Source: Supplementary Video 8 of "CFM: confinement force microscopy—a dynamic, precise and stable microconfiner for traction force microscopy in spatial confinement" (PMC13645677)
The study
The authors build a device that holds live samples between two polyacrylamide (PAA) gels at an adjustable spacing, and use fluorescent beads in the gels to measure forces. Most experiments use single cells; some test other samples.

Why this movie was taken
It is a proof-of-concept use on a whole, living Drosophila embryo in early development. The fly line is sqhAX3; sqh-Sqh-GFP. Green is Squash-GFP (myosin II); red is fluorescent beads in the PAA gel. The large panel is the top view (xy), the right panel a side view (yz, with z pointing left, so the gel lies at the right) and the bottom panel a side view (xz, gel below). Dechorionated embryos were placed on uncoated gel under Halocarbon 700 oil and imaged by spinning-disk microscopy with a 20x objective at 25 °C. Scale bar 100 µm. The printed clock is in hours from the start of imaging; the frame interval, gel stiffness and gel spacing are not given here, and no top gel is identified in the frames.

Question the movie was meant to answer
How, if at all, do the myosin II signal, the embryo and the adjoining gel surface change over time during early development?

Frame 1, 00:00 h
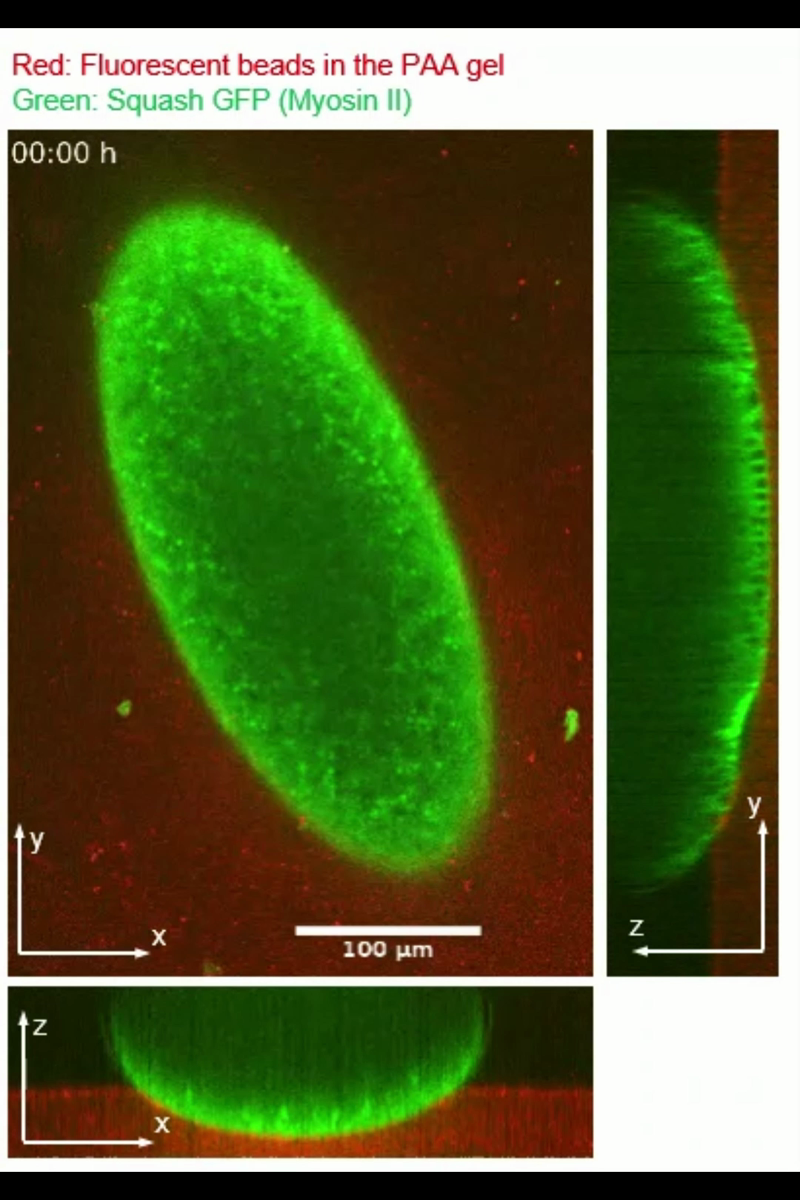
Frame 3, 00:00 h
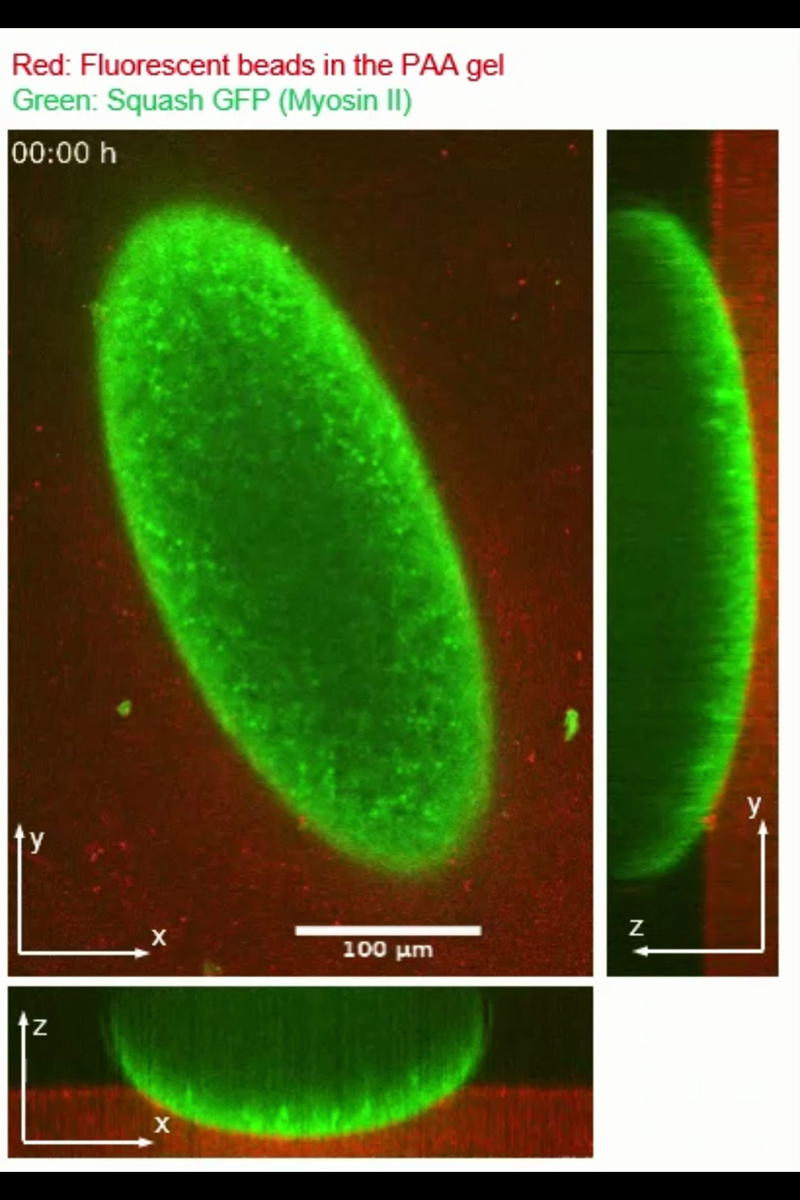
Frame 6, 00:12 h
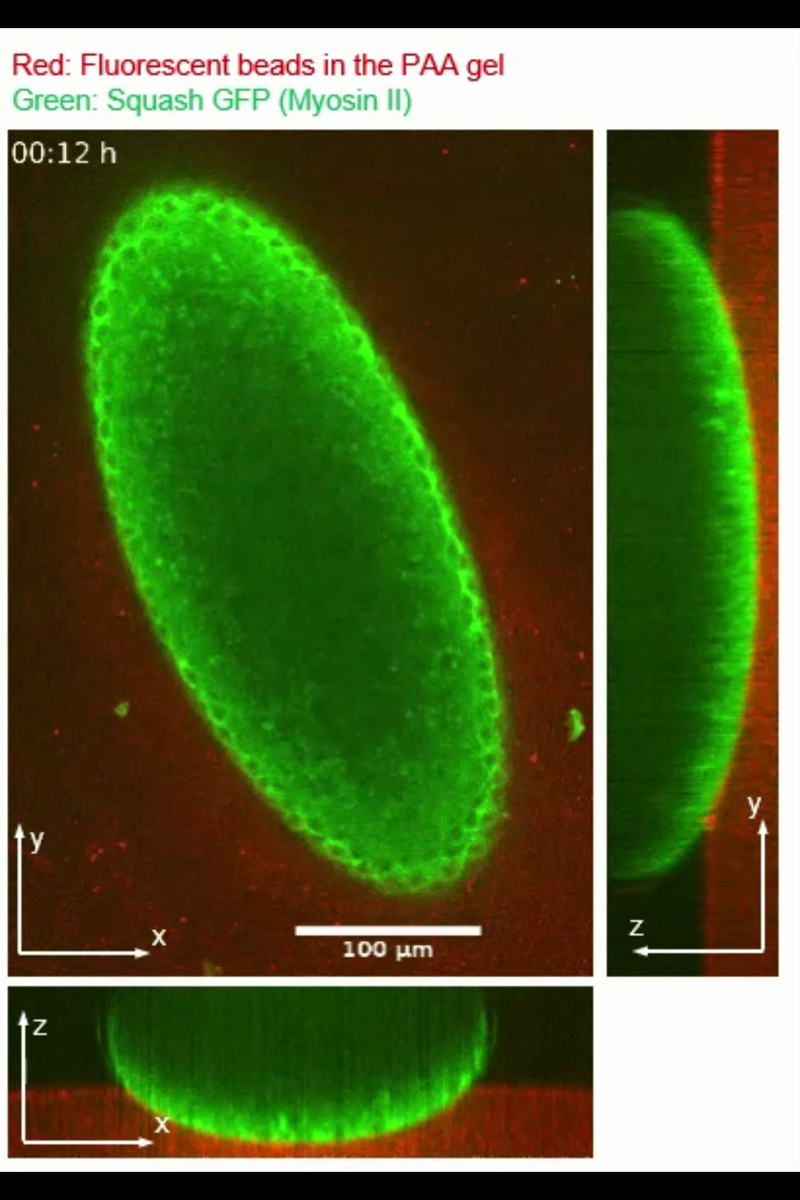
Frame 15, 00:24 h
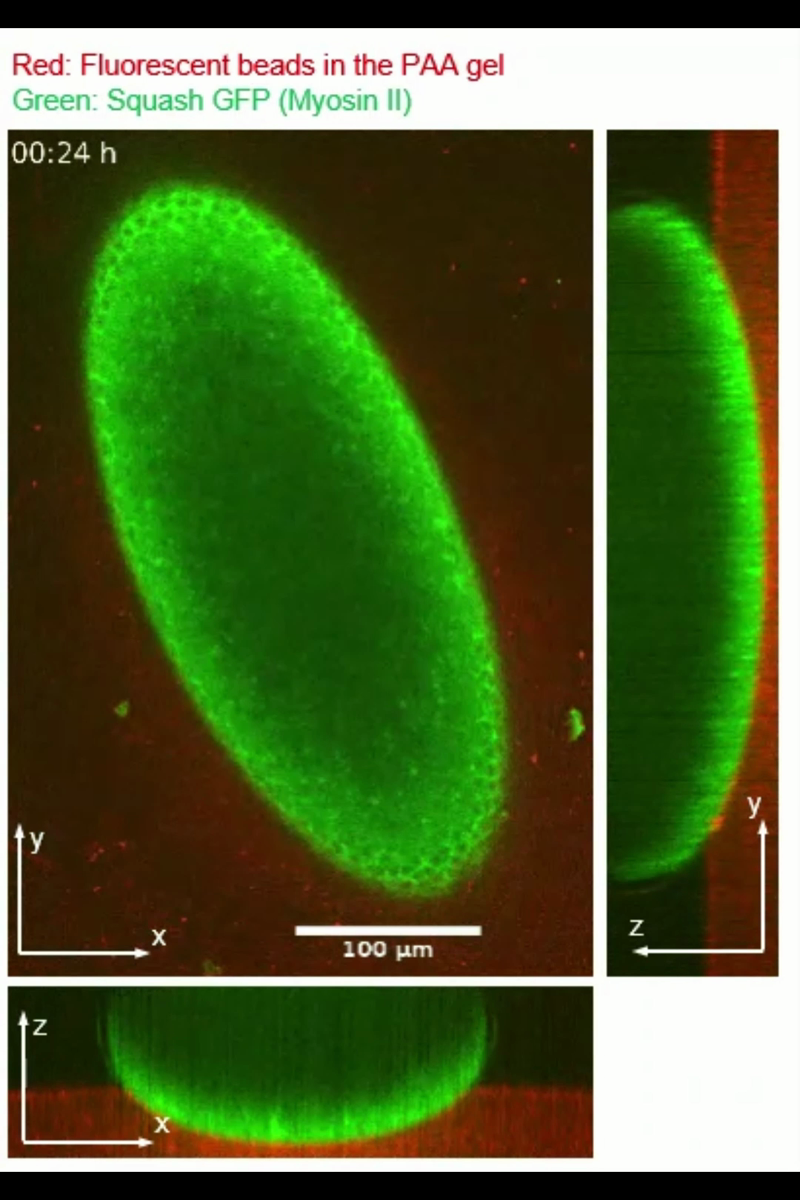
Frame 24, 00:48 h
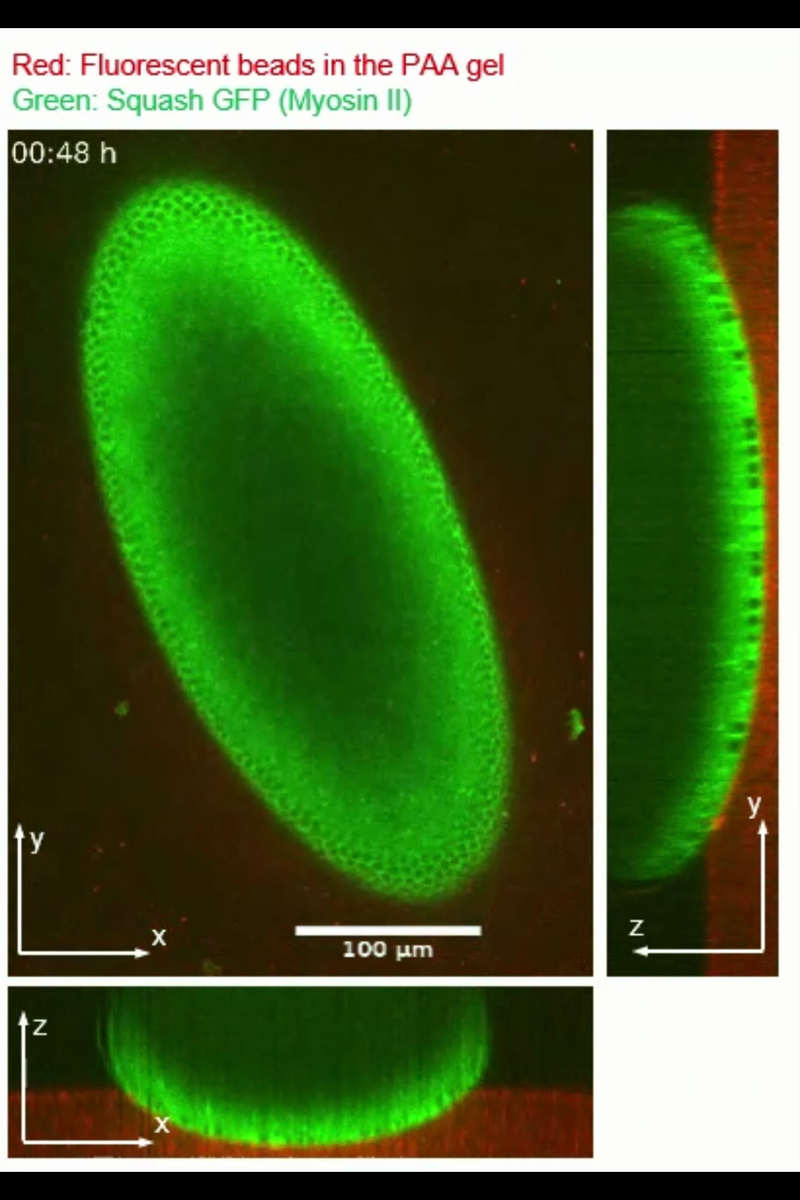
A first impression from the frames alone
The embryo is pressed about 26 µm into the gel although it should float in Halocarbon 700. Seen: the embryo sits in a deep, smooth hollow from 00:00 h onward, and no top gel is identified. Established: Halocarbon 700 is a dense oil, clearly denser than a fly embryo, so an embryo in it should be lifted, not pressed down. Inference: if the gel really lies below the embryo as drawn, gravity cannot make the hollow. An unseen upper gel, a capillary film of residual water between the embryo and the hydrogel under oil, or adhesion must hold it down. If the gel is physically the upper one, buoyancy pushes the right way, but my order-of-magnitude estimate from typical embryo dimensions is only tens of nN, which looks too small to indent a kPa-range gel this far. The dominant load on the bead layer may therefore be capillary or imposed confinement, large enough to hide small forces from morphogenesis.

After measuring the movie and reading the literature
Embryo dents gel because an upper gel confines it
The one fly embryo filmed really does sit in a dent about 26–30 µm deep in the soft gel, and the paper's supplement shows it was held under a second, stiffer gel that the movie does not show, which is probably what presses it in.

What cannot be tested comes first: no frame shows this embryo without the upper gel, no dead embryo is shown, and the gap is not reported. The cause below is therefore inferred, and for one embryo only.

A fly embryo under Halocarbon 700 should float, yet here it lies deep in the gel drawn beneath it. The dent is real. It is present at 12 of 12 distinct time points, 26–27 µm deep at the start and 28–30 µm afterwards, whichever correction for green bleed is used. The raw bead channel shows a clean bowl, and the side view in the other direction agrees. Depths assume that the side panels share the scale of the top view.

The reader's physics holds. A published protocol relies on embryos floating in halocarbon oil. With usual densities the lift is about 54–70 nN, while such a dent in a 1.2 kPa gel needs micronewtons; buoyancy alone would make about 2 µm. Something else presses.

The likely agent is documented. Supplementary Fig. 3a draws this embryo between a stiff 114 kPa upper gel and a soft 1.2 kPa lower gel. Note 4 says the embryos were confined and speaks of the underlying gel. The Methods move the top gel downward according to sample size. The side panel ends before the upper gel comes into view. The reader listed an unseen upper gel as one option; it was there, and the puzzle comes from the cropped view.

Some measurements do not help this reading. The cross-section cannot show squeezing from above. In the spheroid movie with the same gels the upper gel comes down, but no hollow can be measured. A residual water film could pull with up to tens of micronewtons, so the force balance does not exclude it. The gel rises 0.6–1.7 µm beside the embryo on the right but not on the left, which fits pulling or the bulging of a thin layer. No film is seen.

The reader also feared that a large imposed load hides small forces. The authors normalise each embryo to its start and report a small increase during cellularization. In this embryo my depth falls slightly over those stages, 29.6 to 28.7 µm, though their measure may differ and their six curves themselves vary.

I score this low: a true observation whose probable explanation is already in the supplement. Repeating it with the upper gel raised would settle the load.

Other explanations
(1) Capillary film of rinse water between embryo and hydrogel under oil. For: embryos were washed in water; with an assumed 30–50 mN/m, tension over stiffness is 25–42 µm, near the dent depth, and tension times perimeter bounds the pull at 22–37 µN; a rim exists on one side. Against: no film or meniscus seen; rim absent on the left, and bulging of a thin squeezed layer could equally make it. Main load 0.1; some contribution 0.3, untested. (2) Buoyancy with the pictured gel physically on top. Against: Note 4, the schematic and force too small. 0.01. (3) Optical artefact. Beads truly absent from the hollow and depth insensitive to bleed correction; z could still be mis-scaled by up to about 1.4-fold. As full explanation 0.02. (4) Preformed hollow: nothing supports it; the early 3.5 µm deepening argues for load or creep. 0.02.

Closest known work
PMC13645677 (source, opened in passages): same embryo and dent, upper gel documented; gives no absolute depth or load balance. PMC2789762 (opened): embryos are buoyant in halocarbon oil, and the sandwich mounting used with inverted microscopes compresses them; same premise and same kind of answer, but no gel and no force. What is left as new: only the absolute depth and the force estimate for one embryo. Seen in search only, not opened: PMC10584372, PMC6509404 (force application to Drosophila embryos), PMC11841037 (soft layers under capillary bridges).

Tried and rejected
Embryo flattening from the cross-section: ellipse 211–217 µm wide, 120–122 µm high, but the upper half is not imaged, the cut is oblique by about 23° and z is uncalibrated. Rim height as a sign of capillary pull: right side only, fits rivals equally. Video 10 as before/after control: hollow not measurable. Bead brightness under the embryo as compaction: about 1.6 times brighter than beside at frame 3 but falling to about 0.8–1.1 by frame 66, with bleed and optics not excluded.

